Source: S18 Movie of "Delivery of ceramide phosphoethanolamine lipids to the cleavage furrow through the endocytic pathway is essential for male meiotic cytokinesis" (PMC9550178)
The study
The authors examine the sphingolipid ceramide phosphoethanolamine (CPE) and endosomes in Drosophila testis, and ask what part they play in cytokinesis of male meiosis. Developing spermatocytes sit in cysts: 16 interconnected cells wrapped by two somatic cyst cells.

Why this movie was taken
To film a late-endosome marker and a contractile-ring marker together in live control spermatocytes during meiosis I; cysts with these markers were also used for electron microscopy. Cysts were released from dissected testes into culture medium. EYFP-Rab7 (green), under its own promoter, marks late endosomes. mRFP-Anillin (appears orange to yellow here), driven by tubulin-Gal4, labels the contractile ring. One panel: a 3D view of a confocal volume inside a drawn box. General methods give about 80 slices 0.5 µm apart; not stated for this file. 54 frames, about 2 min apart by the printed clock, 0 to about 106 min. Scale bar 10 µm. Whether the cyst is intact, and whether all cells belong to one cyst, is not stated.

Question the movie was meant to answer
Where are Rab7-marked compartments relative to Anillin-labelled structures over time, and does this change as cells divide?

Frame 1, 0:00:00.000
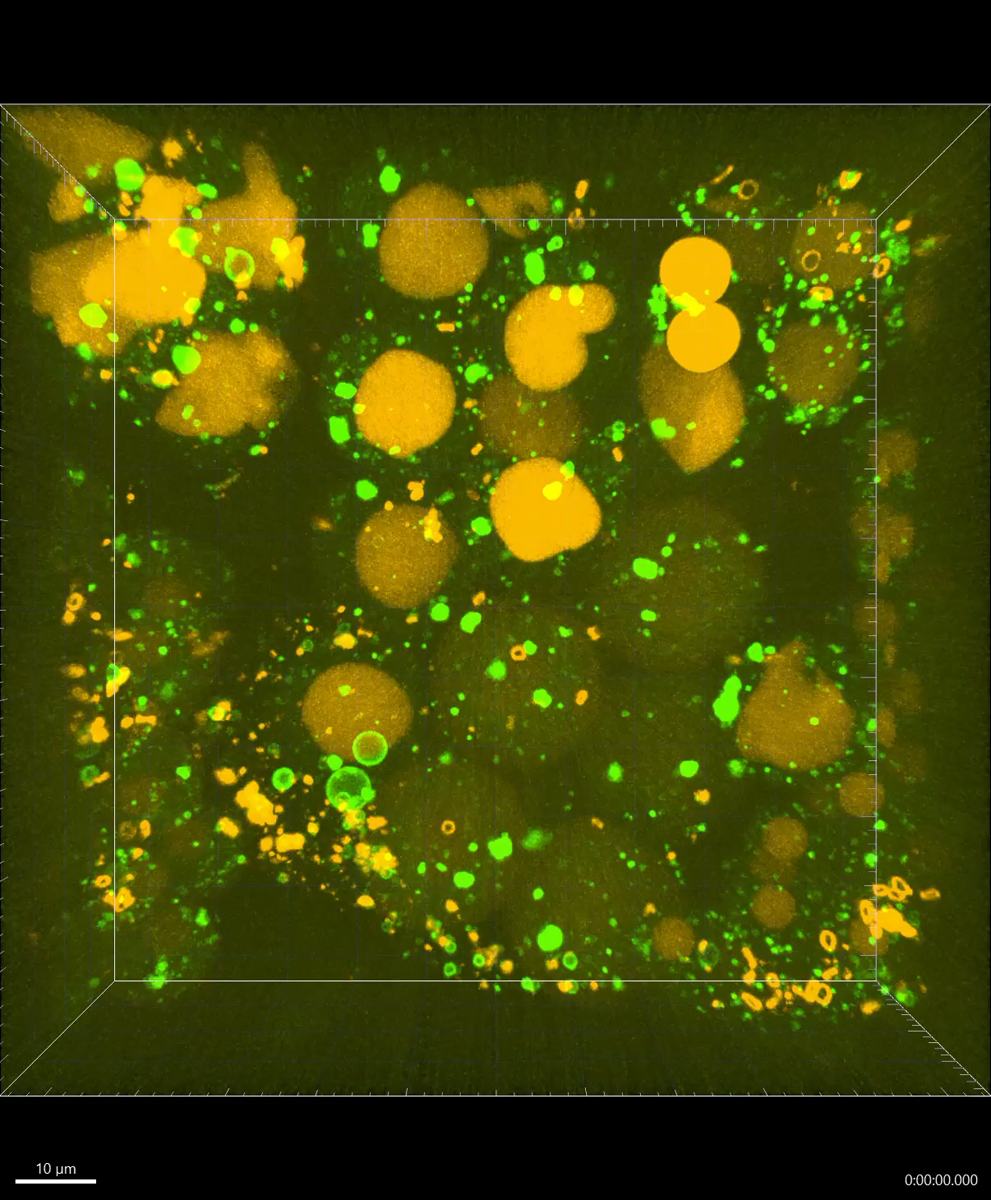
Drosophila spermatocytes normally enter meiosis I as large, interconnected cells, joined by ring canals left from incomplete spermatogonial cytokinesis. Anillin, a scaffold linking actin, myosin and septins to the membrane, is held in the nucleus until division, then moves to the equatorial cortex and contractile ring. Rab7 marks late endosomes, which sort cargo toward lysosomes and could also supply membrane or lipids such as CPE to a furrow. The movie asks where these endosomes lie as Anillin relocates.

Many cells have not yet released Anillin: it fills round bodies about 13 µm across, the size expected of spermatocyte nuclei, with brightness varying from cell to cell, probably through uneven expression. A few fainter, roughly 20 µm spheres are closer to whole-cell size, so these spermatocytes may already have lost their nuclear barrier and let Anillin spread through the cytoplasm. Small Anillin rings, 1–2 µm wide, are probably ring canals; the smaller and irregular Anillin-filled bodies may belong to other germline stages or somatic cells.

Late endosomes are scattered around the nuclei as fine puncta and larger bodies, a few so swollen that Rab7 outlines their limiting membrane. No cell shows a clear equatorial Anillin ring, so this is the pre-furrow baseline.

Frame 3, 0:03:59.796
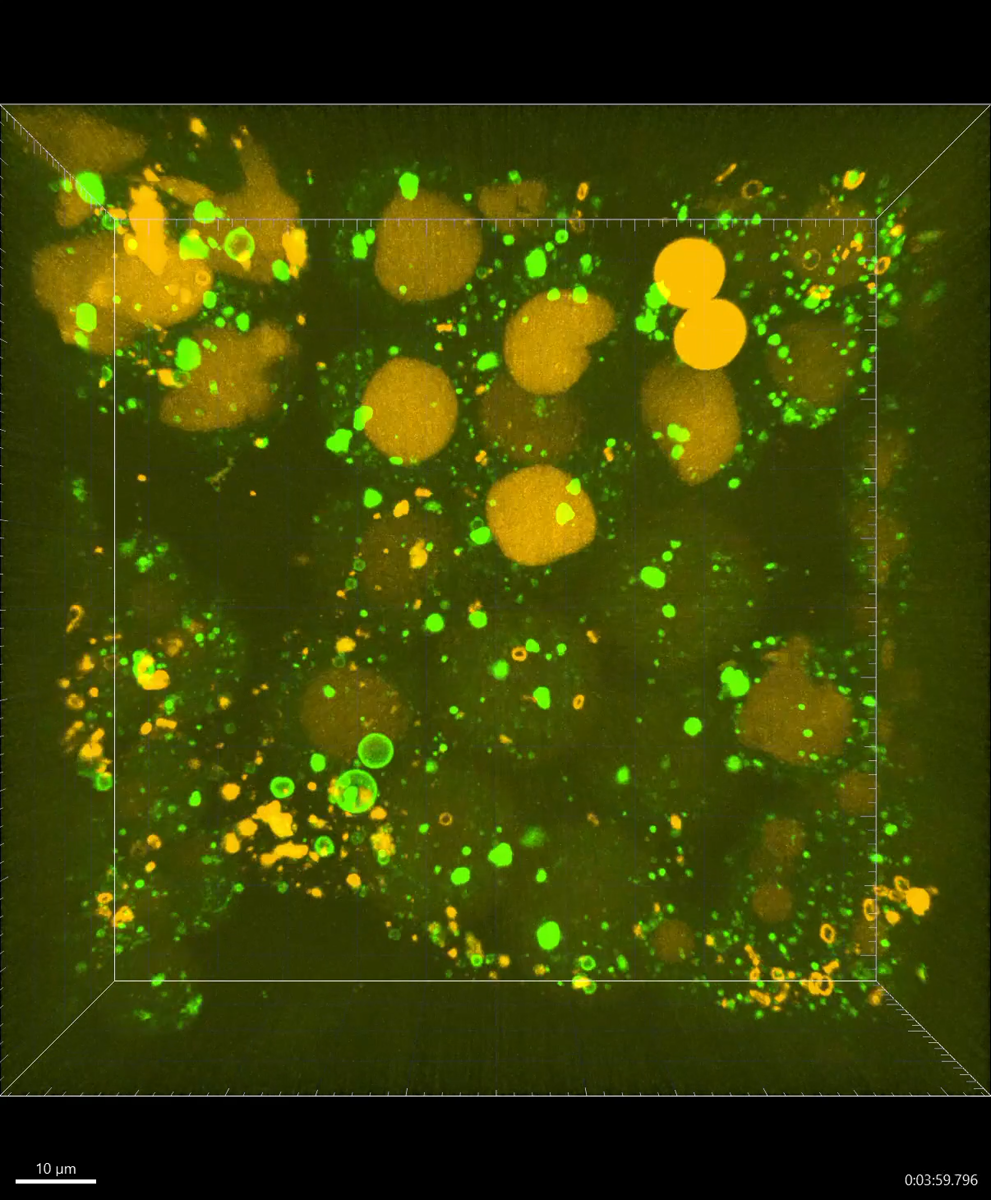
Two spermatocytes are probably entering meiotic division and letting Anillin out of their nuclei almost together. One nucleus just below the upper group and the one beside the swollen late endosomes start at the same brightness; the first loses more than a third of its Anillin signal in two minutes and about two thirds by four, and the second follows closely, losing nearly 60%. A nuclear barrier that becomes permeable would do this: spreading from a 13 µm nucleus into a 20 µm cell dilutes the protein three- to fourfold. In other spermatocyte recordings the envelope opens only near the poles at this stage and its sides persist (PMC5957430), so leakage need not mean the nucleus disappears.

Most other nuclei lose only about a fifth to a third, which suggests bleaching. No clear cytoplasmic rise is visible yet, so release remains an inference.

Late endosomes jostle by a micrometre or so but stay scattered around the nuclei, and the swollen ones keep their Rab7-lined membranes. The ring-canal-like Anillin rings persist, and no equatorial ring has formed for endosomes to gather at.

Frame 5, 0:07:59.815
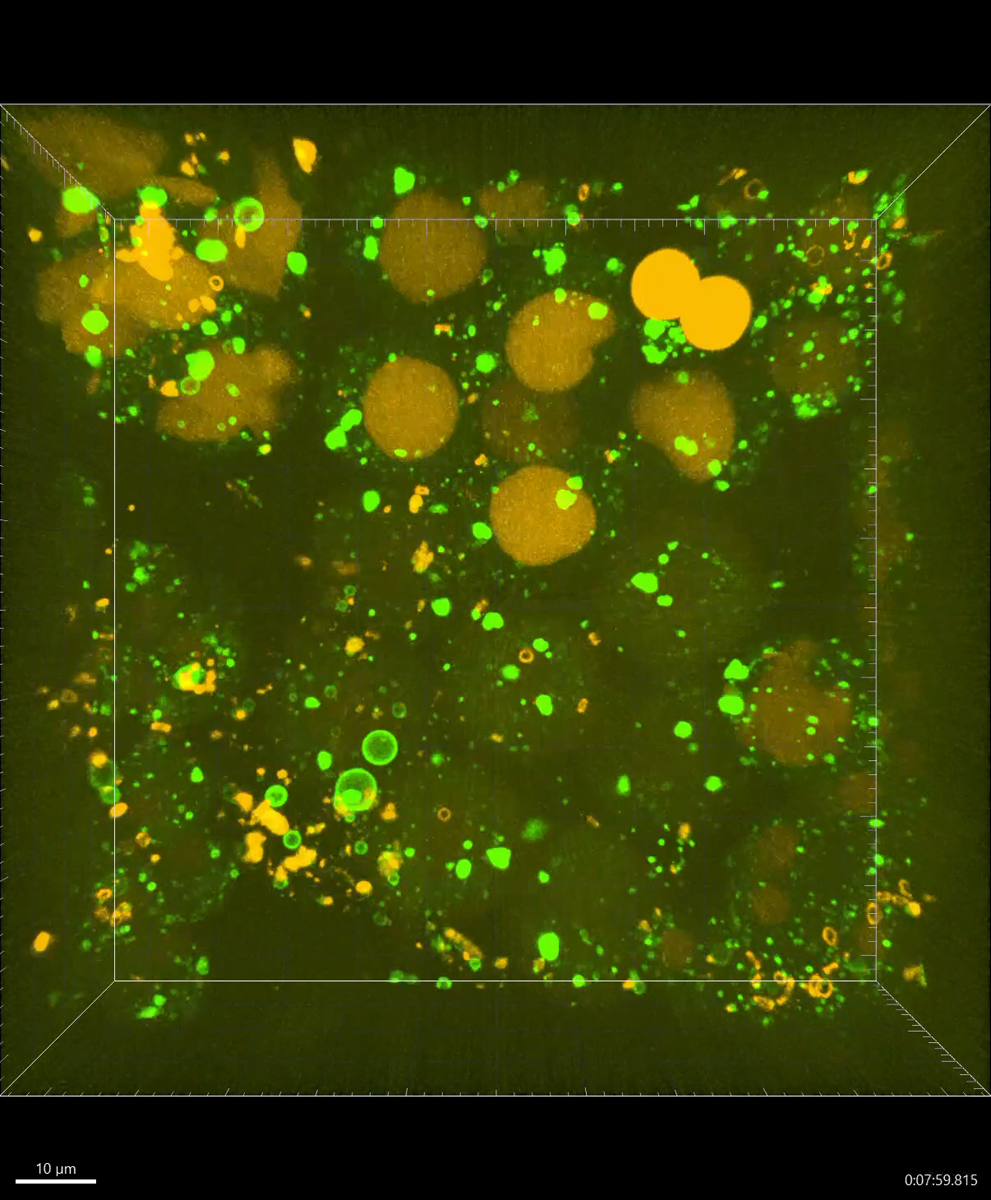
The two leaking spermatocyte nuclei have now emptied. Each keeps falling from about a third or two fifths of its starting Anillin signal at four minutes to about a tenth at eight, while the other nuclei lose only about a fifth over the same four minutes, too little for bleaching to explain the loss. Late endosomes beside the nucleus near the swollen ones barely move, so drift out of the imaged volume is unlikely. What remains over both cells is about as faint as the whole-cell Anillin spheres seen from the start, which fits those spheres being spermatocytes that released Anillin earlier. Two losses in step suggest neighbouring cells enter division almost together, as spermatocytes sharing a cyst usually do, though shared cyst membership is not shown here. The upper nuclei still hold Anillin, so entry is not uniform across the field.

The swollen endosomes keep their Rab7-lined membranes through this loss, and smaller ones stay dispersed. Nuclear release therefore brings no immediate gathering of endosomes. Small ring-canal-like Anillin rings persist, but no equatorial ring is visible yet; the released protein is probably too dilute in the cytoplasm to stand out.

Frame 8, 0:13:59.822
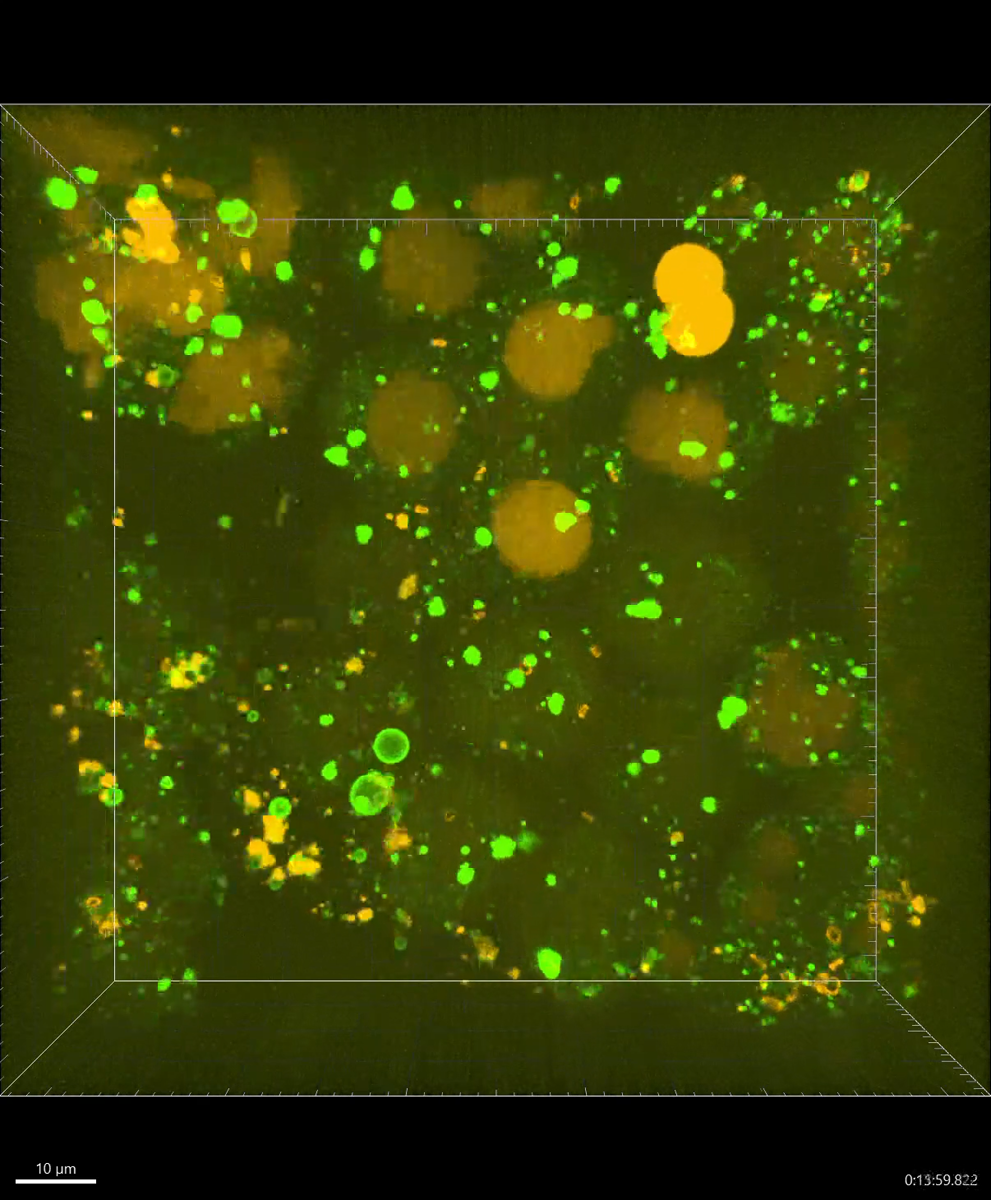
Three more spermatocyte nuclei in the upper group are now losing Anillin faster than bleaching explains. Between eight and fourteen minutes the faint central nucleus loses about two thirds of its remaining signal and sinks almost into the background, the nucleus to its left loses more than half, and the one above that loses over two fifths. The others on the right of the group lose only about a fifth. The decline is slower than in the first two cells but speeds up toward fourteen minutes in the left-hand pair, as a barrier that is just starting to leak would produce; a change in depth could contribute.

The two intensely labelled bodies keep their Anillin and swing around each other, though their display is saturated, so a modest loss would not show. The late-endosome cluster beside them shifts partly in front. The pair probably belongs to one cell, or two attached cells, turning in the culture. At about 9 µm across they are smaller than spermatocyte nuclei, so their cell type is unsure.

Elsewhere late endosomes make only short, local moves. The swollen ones persist, and with no equatorial Anillin ring visible, none gather at a division plane.

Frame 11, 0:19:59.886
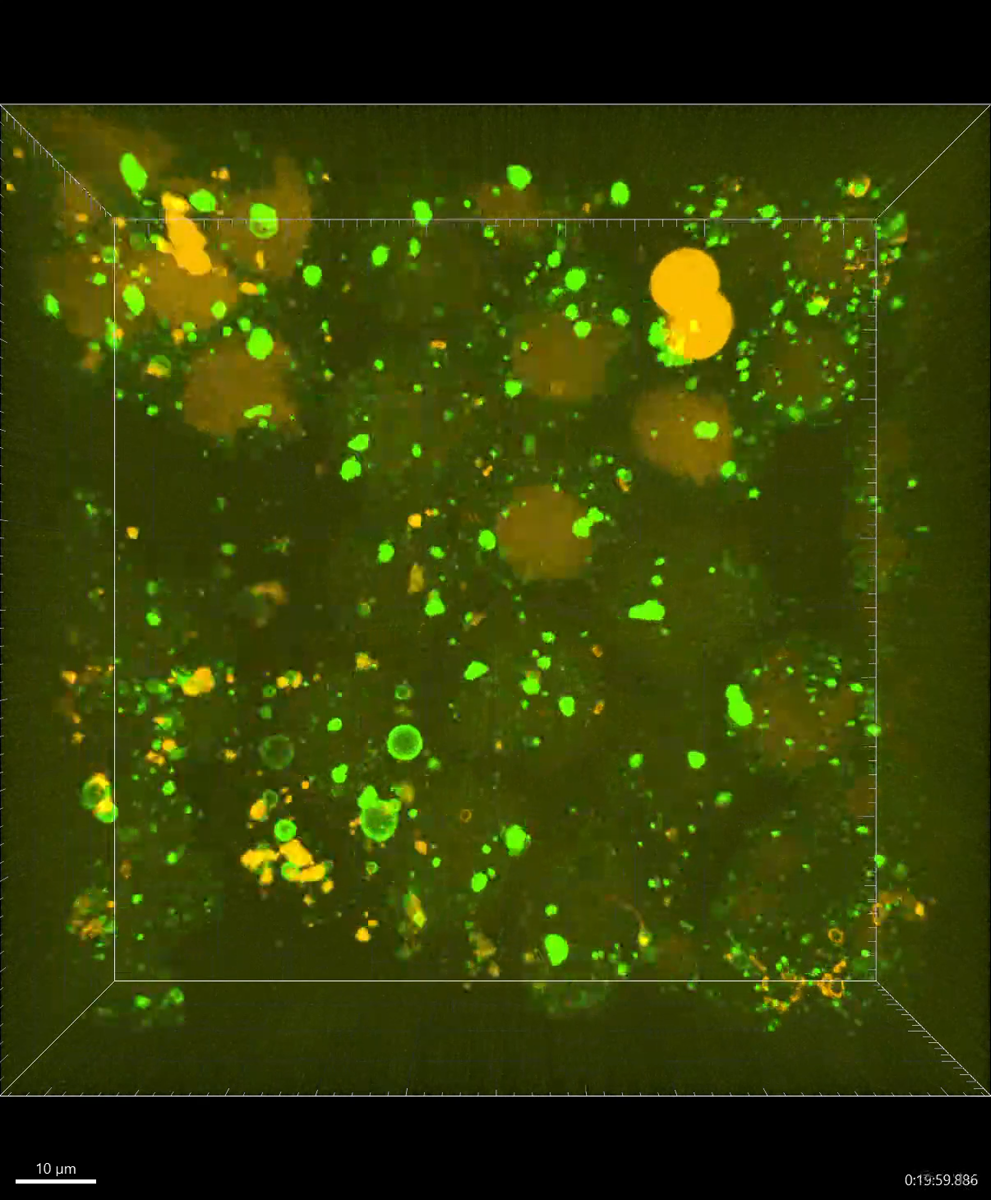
Several more spermatocytes are now probably losing the nuclear barrier that holds Anillin, in a staggered sequence. In the upper group, the two left-hand nuclei finish first: the lower one is nearly gone by 16 minutes and lost by 18, and the upper one fades almost to background by 20. A very faint haze, about the size of a whole cell, surrounds the lower one as it empties, the nearest thing yet to Anillin appearing in the cytoplasm. The two brighter nuclei to their right dim no faster than bleaching until 16 minutes, then weaken, the upper one more sharply. The nucleus further right dims much less, so bleaching alone cannot explain the pattern. A signal passing between connected cells could produce this order, but that is a guess.

Late endosomes beside the fading nuclei stay in loose clusters and do not collect at one plane. Smaller Rab7 bodies now abut one swollen endosome, possibly docking; fusion is not shown. Near the lower edge a faint curved line of Anillin appears by 20 minutes beside a large late endosome, in a region with no filled nucleus. It may be the start of a contractile ring, but no complete ring is visible.

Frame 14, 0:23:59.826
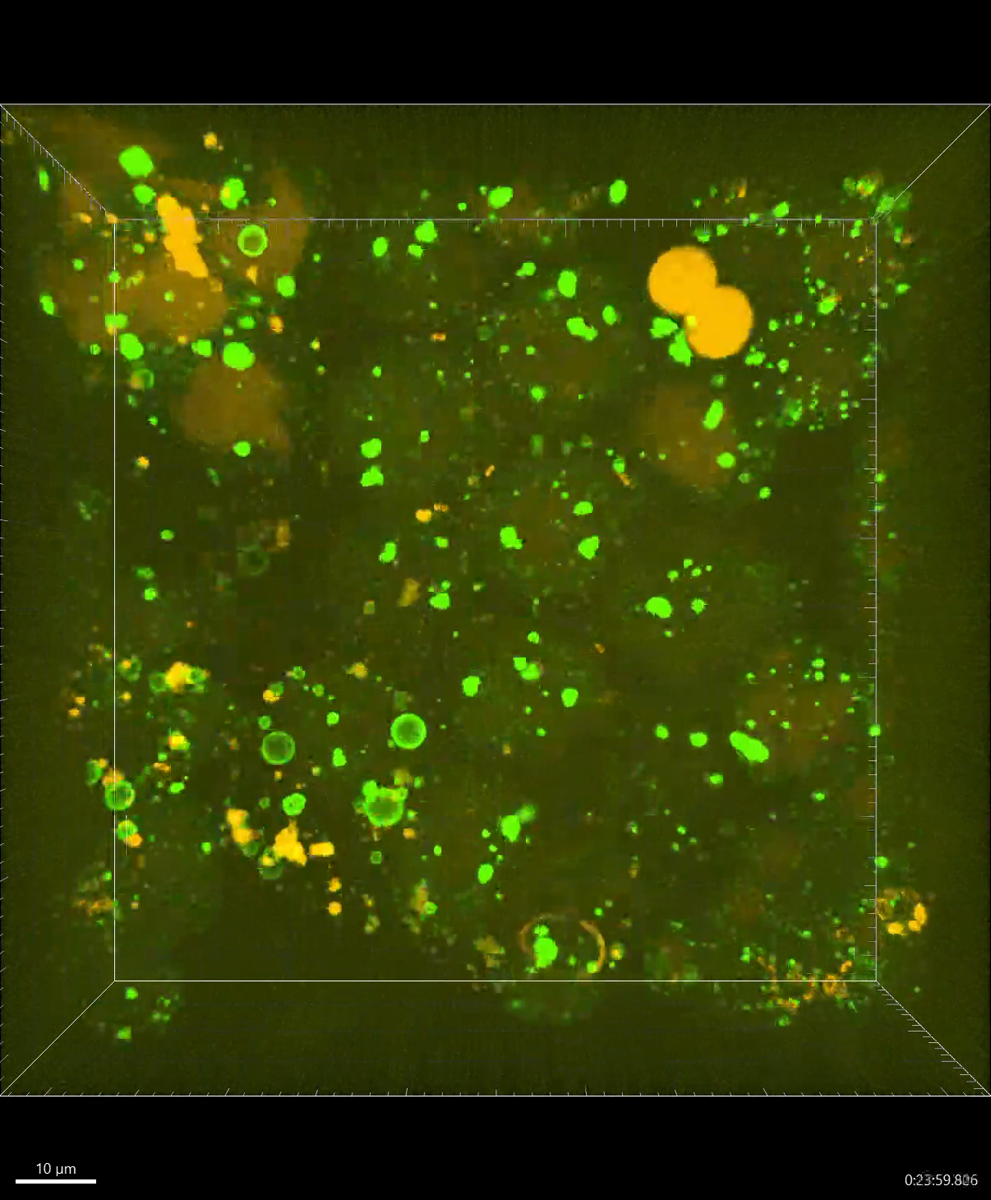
Anillin now forms the first clear contractile ring in this movie, in a cell near the lower edge of the cyst region. The faint arc seen there at twenty minutes has grown into a ring viewed nearly face-on and broken in places; it is about 12 µm across when first nearly complete and already slightly smaller, about 10.5 µm. Its thin outline and size fit a furrow far better than a 1–2 µm ring canal. It lies at the edge of one of the faint whole-cell Anillin spheres noted at the start, and that region had no filled nucleus, so this cell had probably released its Anillin and entered division ahead of the others.

A large late endosome lies inside the ring in projection, with smaller Rab7 bodies near the rim. It was there before the ring became clear, so this is not evidence of recruitment, and its depth is unknown.

Above, the upper and lower of the three remaining central nuclei dim first and almost vanish; the rightmost holds its Anillin longer and has only begun its faster fade, still clearly outlined. This sequence strengthens the case for staggered release. Late endosomes there remain dispersed, with no ring yet.

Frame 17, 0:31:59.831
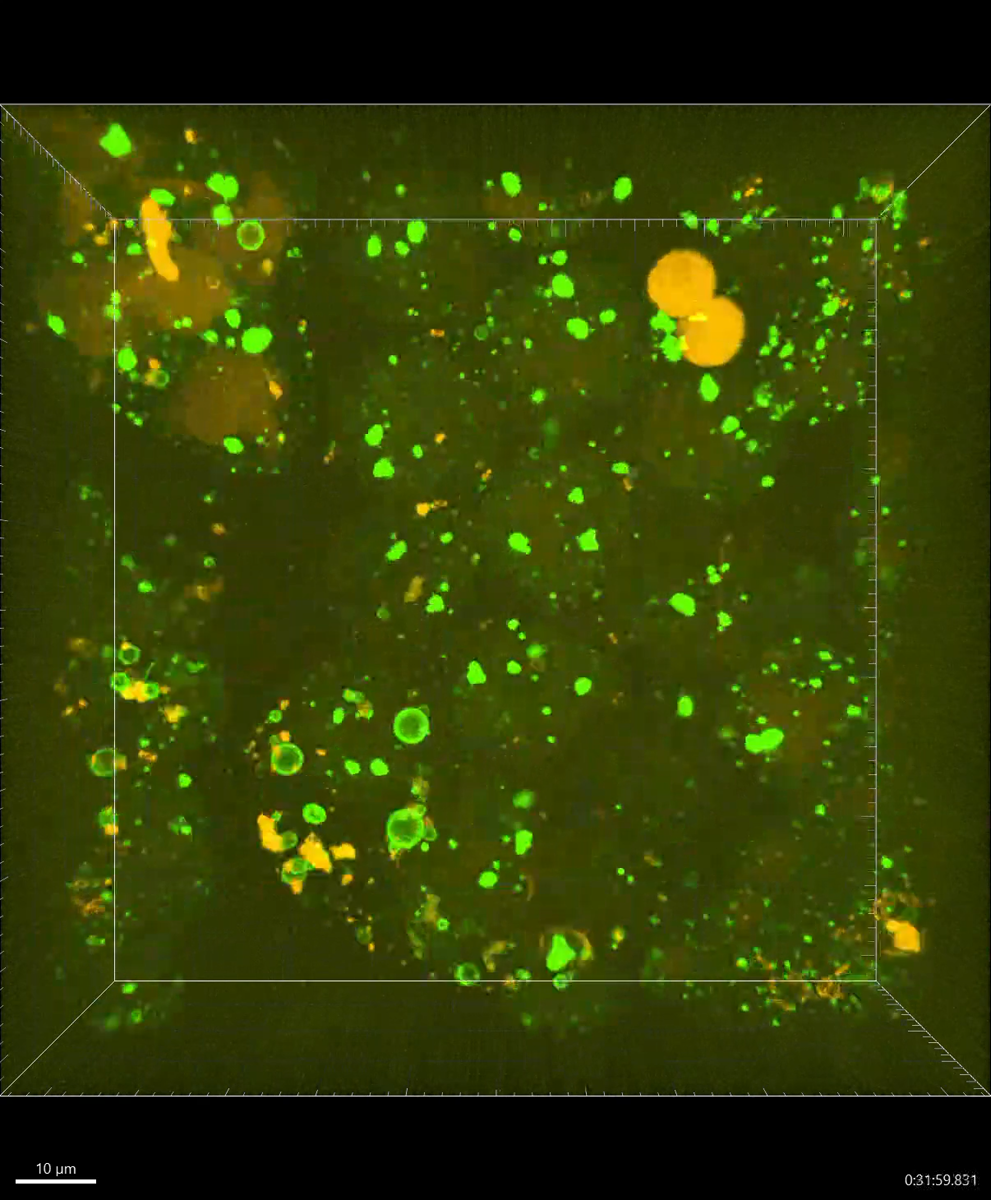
Anillin's first clear contractile ring is now constricting, so this spermatocyte has moved from ring assembly to furrow ingression. The ring has narrowed from about 12 µm, when first nearly complete at 24 minutes, to roughly 6 µm. A steady decrease of about 0.75 µm per minute suggests actomyosin is pulling the membrane inward, although tilting of the ring could account for part of it.

The large late endosome stays within the ring's outline and shifts about 2 µm with it, so it now fills much of the opening. It may be held near the division plane, or caught in the narrowing cytoplasmic passage. Its depth is still unknown, so contact with the furrow is not shown. Short Anillin arcs beside this ring and just above it may be other rings seen obliquely. In a cell to the right, a very thin straight Anillin line crosses a group of small late endosomes, possibly another ring starting edge-on.

The last of the central nuclei fades almost to background, completing that group's probable Anillin release, while the bright pair retains its signal. Late endosomes elsewhere remain dispersed, with no visible ring among the central cells.

